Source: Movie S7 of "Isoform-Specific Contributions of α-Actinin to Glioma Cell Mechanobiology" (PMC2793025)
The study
The authors use siRNA to reduce either of two non-muscle isoforms of the actin-binding protein α-actinin (α-actinin-1 or α-actinin-4) in cultured U373-MG human glioma cells, and examine cell structure, mechanics and motility, with or without drugs that act on myosin-based contractility.

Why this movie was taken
It is one of a set combining knockdown of one isoform with one inhibitor. Here the cells were transfected with siRNA against α-actinin-1 (siACTN1; knockdown is partial) and exposed to 10 µM Y27632, an inhibitor of Rho-associated kinase (ROCK). The methods say drug was added 1 hour before time-lapse imaging. Cells are on collagen-coated tissue culture plastic. Single panel, phase contrast, no fluorescent marker. The methods give 10× magnification and one frame every 15 min for at least 6 hours; the file has 28 frames. No clock or scale bar is visible in the first and last frames.

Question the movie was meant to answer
How do glioma cells with reduced α-actinin-1 move, and what shapes do they take, while ROCK is inhibited?

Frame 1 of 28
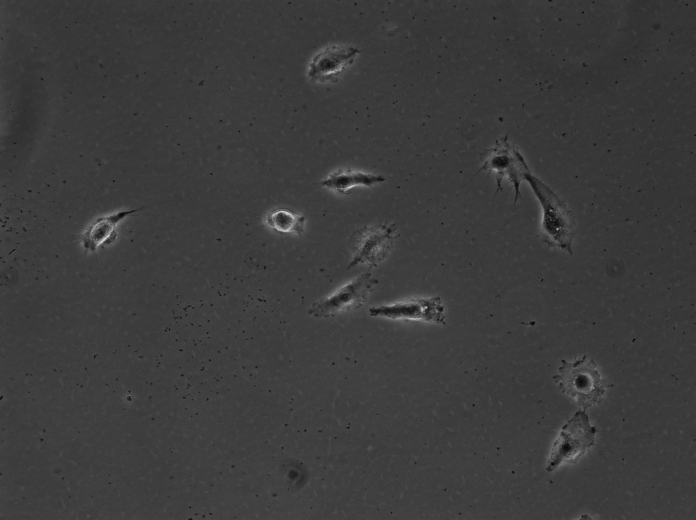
U373-MG glioma cells crawl by pushing a lamellipodium forward with actin polymerization, gripping collagen through integrin adhesions, and using myosin II to pull the body along and detach the rear. α-Actinin crosslinks actin filaments into bundles and links them to adhesions, helping the cell build stress fibres and transmit tension. ROCK keeps myosin II active, by phosphorylating its light chain and inhibiting the light-chain phosphatase. Here both are weakened: α-actinin-1 is partly depleted, and Y27632 has, by the methods, been acting for about an hour. The movie asks whether such cells can still protrude, retract and travel.

The cells are sparse, yet most touch or nearly touch a neighbour: two pairs are in contact and three central cells lie close together. They have no common shape. Several are spindle-shaped or wedge-shaped, with a broad, ragged end and a narrow one, probably front and tail, though one frame cannot give direction. One is spread radially around its nucleus with a scalloped margin; another bears several thin spikes, which could be new protrusions or remnants of edges that failed to retract. One compact cell has a bright phase halo, so it is thick and poorly spread, perhaps rounding for division or weakly attached. Spindles like these also occur among undrugged α-actinin-1-depleted cells in a companion movie, whereas control-siRNA cells under Y27632 are already broadly spread when their movie opens, so the drug's effect may not be fully developed here.

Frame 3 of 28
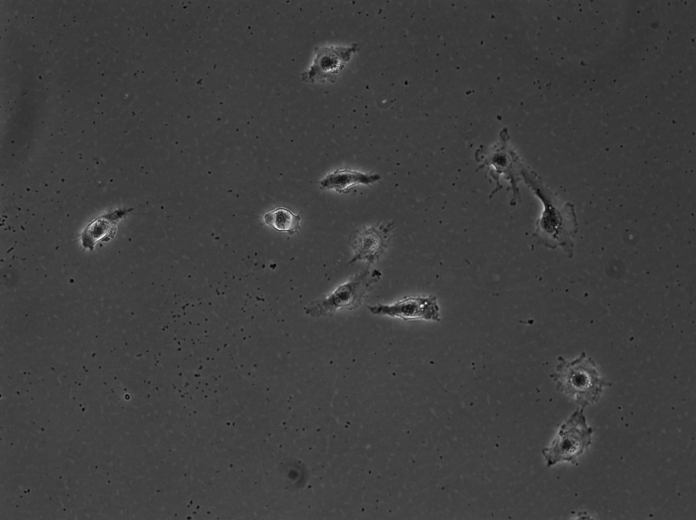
The cells are loosening and protruding at their edges before they travel: over about 30 minutes the cell bodies hardly leave their places, apart from a small shift shared by the whole field. The clearest change comes in the second half of the interval. The spiked cell's narrow projections widen into lobes with flared tips, so at least some of the spikes flagged earlier are sites of active protrusion. Its partner, formerly a smooth spindle, spreads a thin, ragged lamella around its body, and the uppermost cell also flattens at its margin. Actin polymerization probably continues, while weak ROCK–myosin tension no longer holds the sides straight; in other cells, ROCK inhibition favours such spreading.

Such a sudden change in several cells, just as the field itself begins to shift, could mean a recent disturbance or drug addition, although the methods place the drug earlier. In fibroblasts, Y27632 makes edges protrude within a 30-minute exposure (PMC4766498), so a response first appearing after an hour would be late. The compact cell has neither divided nor spread, so the response is uneven.

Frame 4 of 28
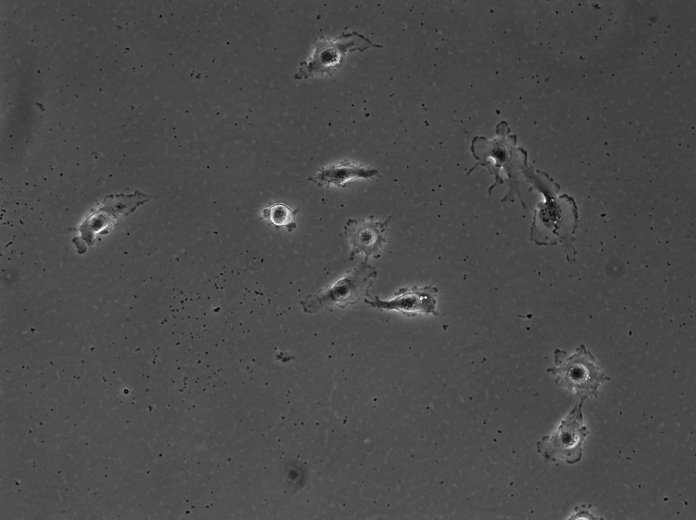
The protrusive response is spreading to most of the cells, and actin-driven edges are now advancing on several sides of a cell at once. In these 15 minutes, the spiked cell fills out rounded lobes with phase-dense rims, while its partner opens broad fans on both sides of its body. The far-left cell widens its thin process into a flat lamella, and the uppermost cell extends its pointed end. The dense rims are probably thickened or ruffling actin-rich margins. Known effects of ROCK inhibition include weaker cortical tension and often more Rac-driven protrusion, which could explain these competing fronts.

Beyond a field-wide shift, the nuclei barely move, so spreading has not yet become travel. The spindle cell gains only a fringe of fine spikes, and the compact cell stays round with small marginal lobes. In the same 15 minutes the whole field becomes almost a fifth brighter, and a companion movie that shares this one's optical marks brightens and shifts at the same frames while its cells also start to spread. A disturbance common to the dish, or a drug addition, is therefore a good candidate for the trigger, but this cannot separate drug from knockdown.

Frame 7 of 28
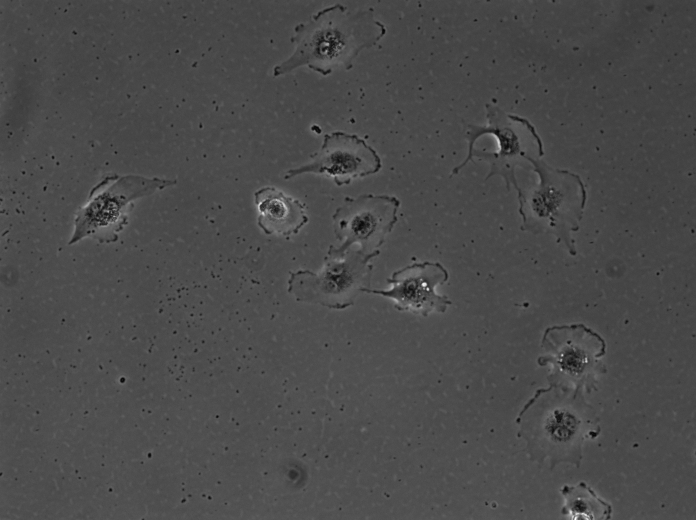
The cells now flatten into broad lamellae, and several resolve the competing fronts into one dominant fan opposite a narrow tail. Small lobes merge into continuous sheets with dense, scalloped, probably ruffling rims, while the halos fade as cell bodies thin. The spindle cell shows this best: one side bulges first, then widens into a fan as the other end narrows to a tail. The far-left cell redirects growth, its broad ends tapering as ruffled edges open along its flanks.

The compact cell spreads last, mostly in the final 15 minutes, as a single disc, so weak attachment now fits better than preparation for division.

Actin assembly is probably outrunning weakened cortical tension. Yet the spiked cell's deepening concave edge and the tapering tails suggest some tension persists, perhaps through ROCK-independent myosin activation or incomplete inhibition. Most nuclei have barely moved once the field shift is discounted: the cells have gained area and polarity, but little travel. Recovery from disturbance could also contribute.

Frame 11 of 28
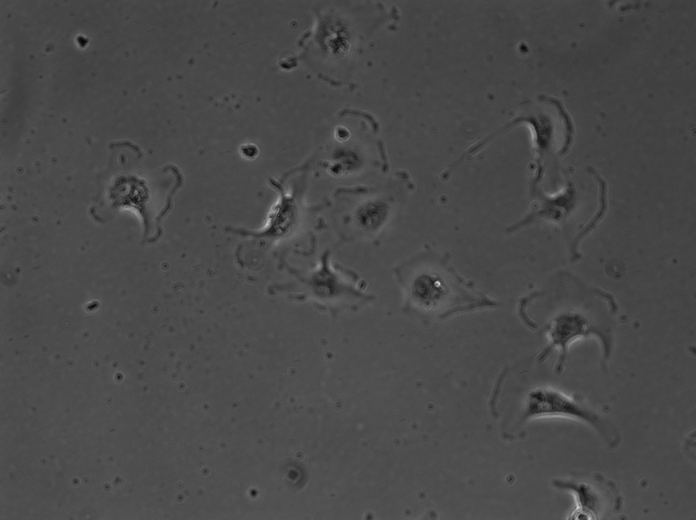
The cells begin to convert spreading into travel, and detaching the rear now looks like the slow step. The spiked cell's body follows its fan while its old tail tip stays almost fixed, so the process between them draws out into a long, thin thread. Reduced myosin pulling and slow adhesion release could explain this, as in other ROCK-inhibited cells. Release still occurs, however: the far-left cell advances and takes in its lower tail late in the hour, while the cell with bright vesicles loses its tail, rounds into a disc, then extends a point on the opposite side.

Touching cells pull apart, first opening gaps and then leaving narrow strands. Some fans lie away from the contact, but both members of the lower pair shift the same way, so simple mutual repulsion is insufficient.

The once-compact cell's disc collapses on one side, and the lowest pair's larger cell becomes a crescent. These concave edges suggest residual tension between adhesions, although defocus exaggerates their halos and hides thin lamellae.

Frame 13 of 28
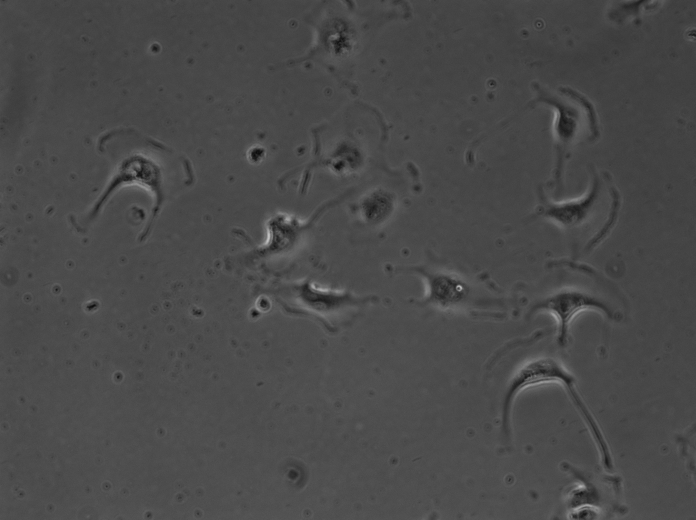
The cells are now crawling, and several take the same form: a thin fan in front, a body bowed behind it, and tails drawn out from the rear corners. The lower pair's larger cell shows it best. Its body advances by roughly a nuclear width while its rear corners do not follow and even creep about half that distance the other way, so they lengthen into trailing arms around a deepening arc. The far-left cell merges its separate lobes into one front and becomes a similar arch, and the foot at the end of its left arm likewise moves away from the body. The middle of the rear evidently comes free before the corners, and residual tension probably bows the edge between the remaining adhesions. The arms are therefore probably not just stretched leftovers: their tips seem to protrude, although defocus makes the exact tip positions uncertain.

Tail release is slow rather than blocked. The spiked cell's tail tip, nearly fixed before, now slides after the body, mostly in the first 15 minutes, and its partner loses its old tail.

The vesicle-bearing cell completes its reversal: its new point opens into a fan, while the opposite edge turns concave. Polarity therefore remains changeable, as competing actin-driven fronts would allow, but drug and knockdown effects remain inseparable.

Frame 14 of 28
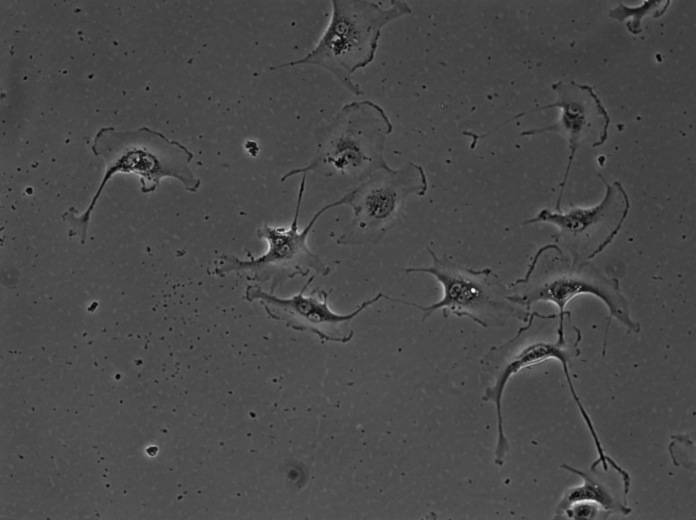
The cells keep crawling with sheet-like fronts, and in the far-left cell rear release proves quick once it happens. One of its two trailing arms shrinks to a short stub under the body within 15 minutes, while the other still anchors the long tail, whose tip is splayed into several short branches. So enough contractility or elastic recoil persists to pull in a freed rear despite ROCK inhibition; probably adhesion release, more than the shortening itself, limits the pace.

The crescent-shaped cell also advances, its body moving ahead while both arm tips remain nearly fixed. Its fan now reaches the trailing process of the cell ahead without visibly recoiling so far.

Refocusing restores the thin lamellae, ruffled rims and fine strands joining neighbours, so these are not bursts of new growth. The strands show that some neighbours, such as the upper-right pair, have drawn apart without fully parting. The broad fronts still fit active actin assembly, but drug and knockdown effects remain inseparable.

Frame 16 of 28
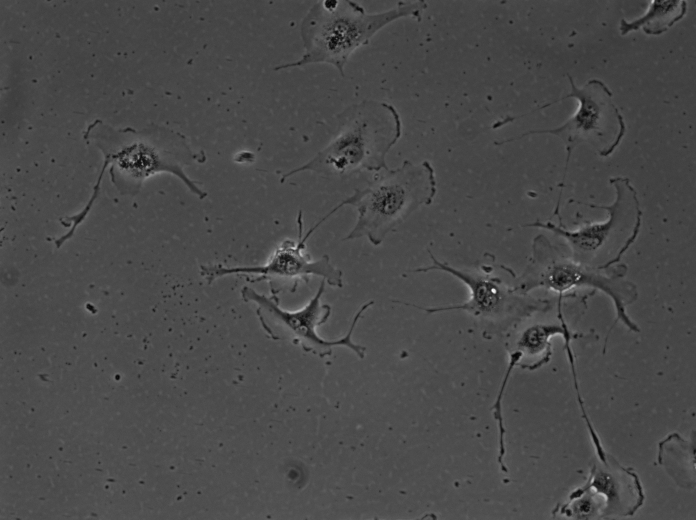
Several cells are now moving their protrusive front to an edge that had been the rear or a flank. In the crescent-shaped cell the body rounds up in the second 15 minutes, and a ruffle-edged lamella opens into the hollow between its trailing arms. The arm tips barely move, and the arms thin and become beaded, so their adhesions evidently still hold. Its former front lies against the cells ahead, so contact could have prompted the switch. Yet the isolated far-left cell also opens a lamella behind its body, and the uppermost cell moves its ruffling from one flank to the opposite one, so contact is not required. Weakened ROCK–myosin tension probably suppresses rear protrusion poorly, letting actin assembly start there.

The far-left cell's long tail also creeps outward at its forked tip, away from the body, so a tail can grow at its end and not only be stretched.

Tail release continues: the upper-right cell's thread tip slides forward, mostly late, and the central cell's upward process shortens early. The vesicle-bearing cell keeps advancing, drawing out two thin tails.

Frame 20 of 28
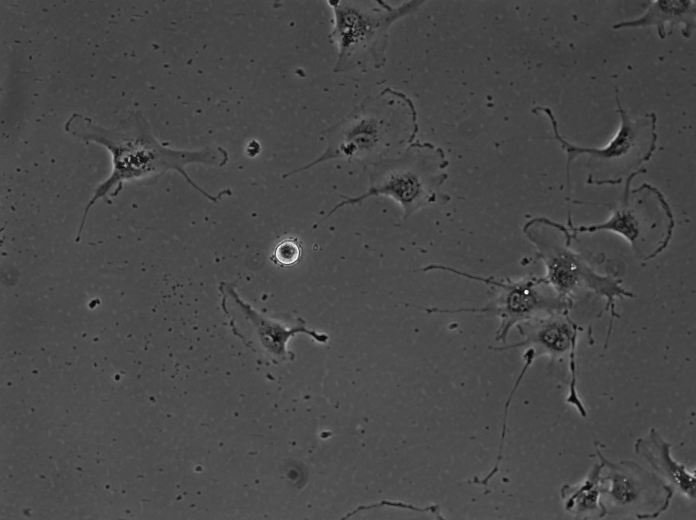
The central cell gives up its spread, polarized shape and rounds completely, possibly entering mitosis. Its lamella is still open 15 minutes in; over the next 15 the body draws into a bright, thick ball with tapering processes, and by the end these are gone. Detachment or early death remains possible, but the outline is smooth, without obvious blebs. Mitotic cells normally disassemble most adhesions and stiffen their cortex, with ROCK contributing; such fast rounding suggests that residual myosin activity, swelling pressure or both suffice here. It also supports adhesion release, rather than lost shortening capacity, as the brake on tails.

The strand joining this cell to its upper neighbour thins and parts after rounding, leaving the neighbour a tapered tail. The crescent-shaped cell flattens again as one arm releases its distant tip and shortens markedly, while the other stays long and its foot creeps further outward. The arched cell below the rounded one collapses its forked end into a single stub, then ruffles along the adjoining edge, so polarity remains unstable.

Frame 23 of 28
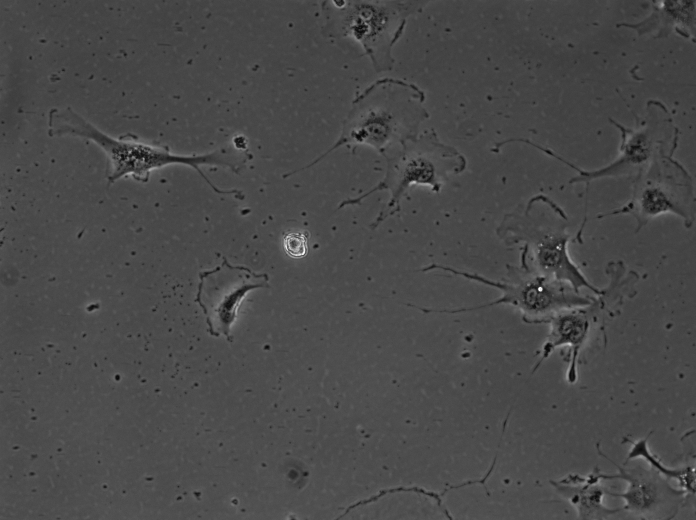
The arched cell below the rounded one settles its competing edges into a single polarity. Two ruffling margins merge into one broad front within 30 minutes, its body shifts back into a concave rear, and its stub is absorbed only in the last 15. This is a compact crawling form without a long tail, so residual tension still suffices when adhesions let go.

The far-left and crescent-shaped cells show the alternative, in which a tail breaks instead of letting go. The far-left cell's lower tail thins to a bead-tipped thread for 30 minutes and parts in the last 15: the inner piece is pulled in, leaving a two-ended spindle, while the tip stays on the collagen. The crescent-shaped cell steadily shortens one arm, but the other thins while its forked far end keeps creeping away, so opposite pulls probably stretch it. By the end its connection to the body is barely visible, although a very thin link could persist. Rear retraction fibres of other migrating cells also eventually break (PMC5674152).

The rounded cell stays a smooth ball for 30 minutes, then becomes smaller-looking and angular. This could be early division, but no furrow or daughters are visible; blebbing, detachment or death remains possible.

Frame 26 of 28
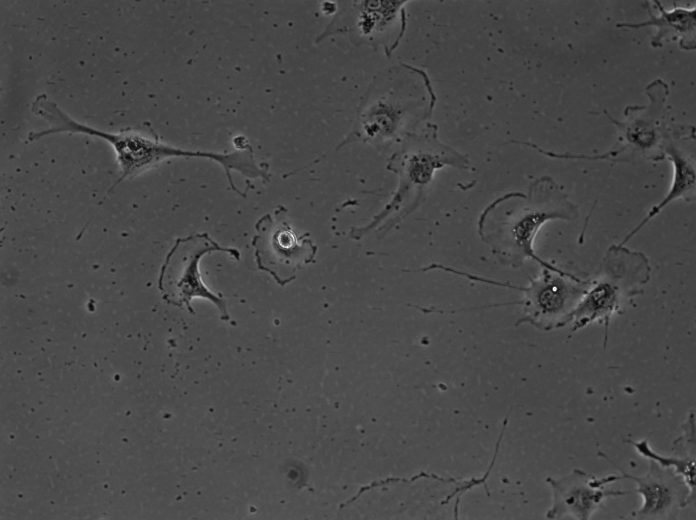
The rounded cell respreads, so its rounding was reversible rather than terminal. A narrow fringe appears within 15 minutes and widens all round the still-thick body into a scalloped disc, showing that adhesion and actin-driven protrusion have resumed. One ball persists throughout and no daughters appear; by contrast, a control-siRNA cell under the same drug in a companion movie goes from flat to two daughters within 45 minutes. Failed cytokinesis, which ROCK inhibition can favour in some other cells (PMC10185344), is possible, but so is transient rounding without mitosis.

Tails now part from several moving cells. The crescent-shaped cell's long arm has clearly broken, and its distal piece keeps its place on the collagen while the cell pulls its short arms into stubs and moves toward its broadening opposite fan. The lower central cell leaves a tail tip behind, and the thread that joined the upper-right pair comes off and remains as a bead-tipped strand. Adhesions thus often outlast the thinned processes attached to them. The two-tailed cell hardly travels, its tail tips still anchored.

The far-left cell lengthens at both ends while its body stays put, probably because opposing fronts cancel. The arched cell briefly bunches up, then restores its front and concave rear, so polarity can recover despite weakened ROCK signalling.

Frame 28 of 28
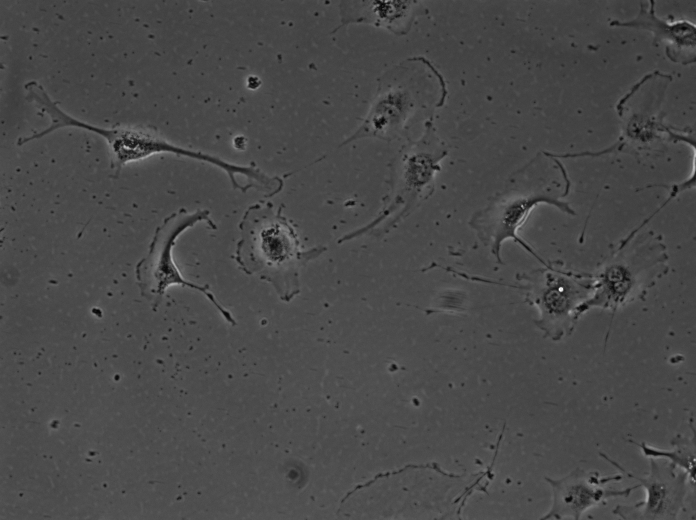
The cells end the movie still crawling but without a stable polarity, and the rounded cell finishes respreading as a single cell. Its body stays thick for the first 15 minutes while its lobes reshape, then flattens abruptly, leaving broad protrusions on several sides. Adhesion and actin assembly have clearly recovered, though a failed division remains possible because nuclear number cannot be resolved.

Rear release still varies from cell to cell. The upper-right cell's long tail shortens, faster in the second 15 minutes, while its body scarcely moves, so residual contractility or elastic recoil can pull in a tail. The arched cell advances and brings one rear corner forward, but its other corner stays anchored and draws out into a thin, beaded arm; its compact form was therefore only temporary. The far-left cell lengthens further without travelling.

Together, these cells protrude, retract and migrate under both treatments, apparently limited by uneven adhesion release and competing fronts. Control-siRNA cells under the same drug also draw out long tails, while undrugged α-actinin-1-depleted cells do not visibly do so, so the tails probably owe more to ROCK inhibition than to the knockdown.

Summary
Glioma cells crawl by linking actin-driven protrusion at the front to adhesion and myosin-driven retraction of the rear. Here retraction should be weakened by ROCK inhibition, and crosslinking by partial α-actinin-1 loss. Times assume 15 min per frame from the first frame. At 0 h the cells are compact, spindle-shaped or spiky. From about 0:30 to 1:30 most spread in near synchrony, first on several sides and then, in many, as one ruffling fan. By 2:30–3:15 they travel, but bodies outrun their adherent rears, leaving arched cells with long, thin tails whose tips sometimes creep further outward. From about 3:30 some cells open new fronts at former rears or flanks. Tails meanwhile slide, shorten quickly or, from about 5:30, break and leave pieces on the collagen, so adhesion release probably sets the pace more than shortening capacity. One cell is fully round at 4:45, starts respreading by 5:45 and is flat at 6:45. At the end, some cells crawl while the far-left cell stretches between opposing fronts.

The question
The movie answers the question partly. It shows directly that the doubly treated cells still protrude, retract and migrate. They adopt broad ruffling fans (frame 7), arches with trailing arms (frame 14), multi-tailed forms with competing fronts (frame 20), and both a crescent with a beaded arm and a stretched two-ended cell (frame 28). Movement is intermittent, with changing polarity and uneven rear release. Companion movies help with the cause. Control-siRNA cells in Y27632 also make long, thin tails, whereas undrugged control and α-actinin-1-depleted cells show none as long; undrugged control cells do form fans with a bowed rear. The tails therefore probably come mainly from ROCK inhibition, and the arched body alone is not specific to it. Any added effect of α-actinin-1 loss remains unmeasured, since each condition is one field and the comparison is by eye. The deposited movie labelled α-actinin-1 siRNA with ML7 is identical, frame for frame, to the one labelled α-actinin-4 siRNA with Y27632, so at least one label or file is wrong and neither can serve as a control. Matched tracking and a measure of knockdown in each cell are still needed.

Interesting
First, most cells spread together during the first 90 minutes (frames 1–7), although the drug was reportedly added an hour earlier and Y27632 makes fibroblast edges protrude within a 30-minute exposure (PMC4766498). The field starts to drift at frame 3 and brightens by almost a fifth at frame 4, and a companion movie sharing the same optical marks drifts, brightens and has spreading cells at the same time. A disturbance of the dish or a late drug addition now looks likely, but neither is recorded. Imaging through drug and vehicle addition, then washout, would test this.

Second, the central cell rounds and respreads without visible daughters (frames 18–28). A control-siRNA cell under the same drug instead goes from flat to two daughters within 45 minutes. Failed cytokinesis, mitotic slippage or rounding without mitosis are possible. The reversal is clear; its cause is uncertain. Labelled histone and membrane would show chromosome condensation, furrowing and nuclear number.

Third, several moving cells leave tail pieces on the collagen (frames 23–28): the far-left, crescent-shaped, lower central and upper-right cells each lose one, and the pieces stay in place once separated. Some adhesions therefore outlast the thinning arms. I am confident of the breakage, less so of whether it is more frequent than in other conditions. Membrane and paxillin labels, with α-actinin-1 rescue and drug washout, would test its cause.

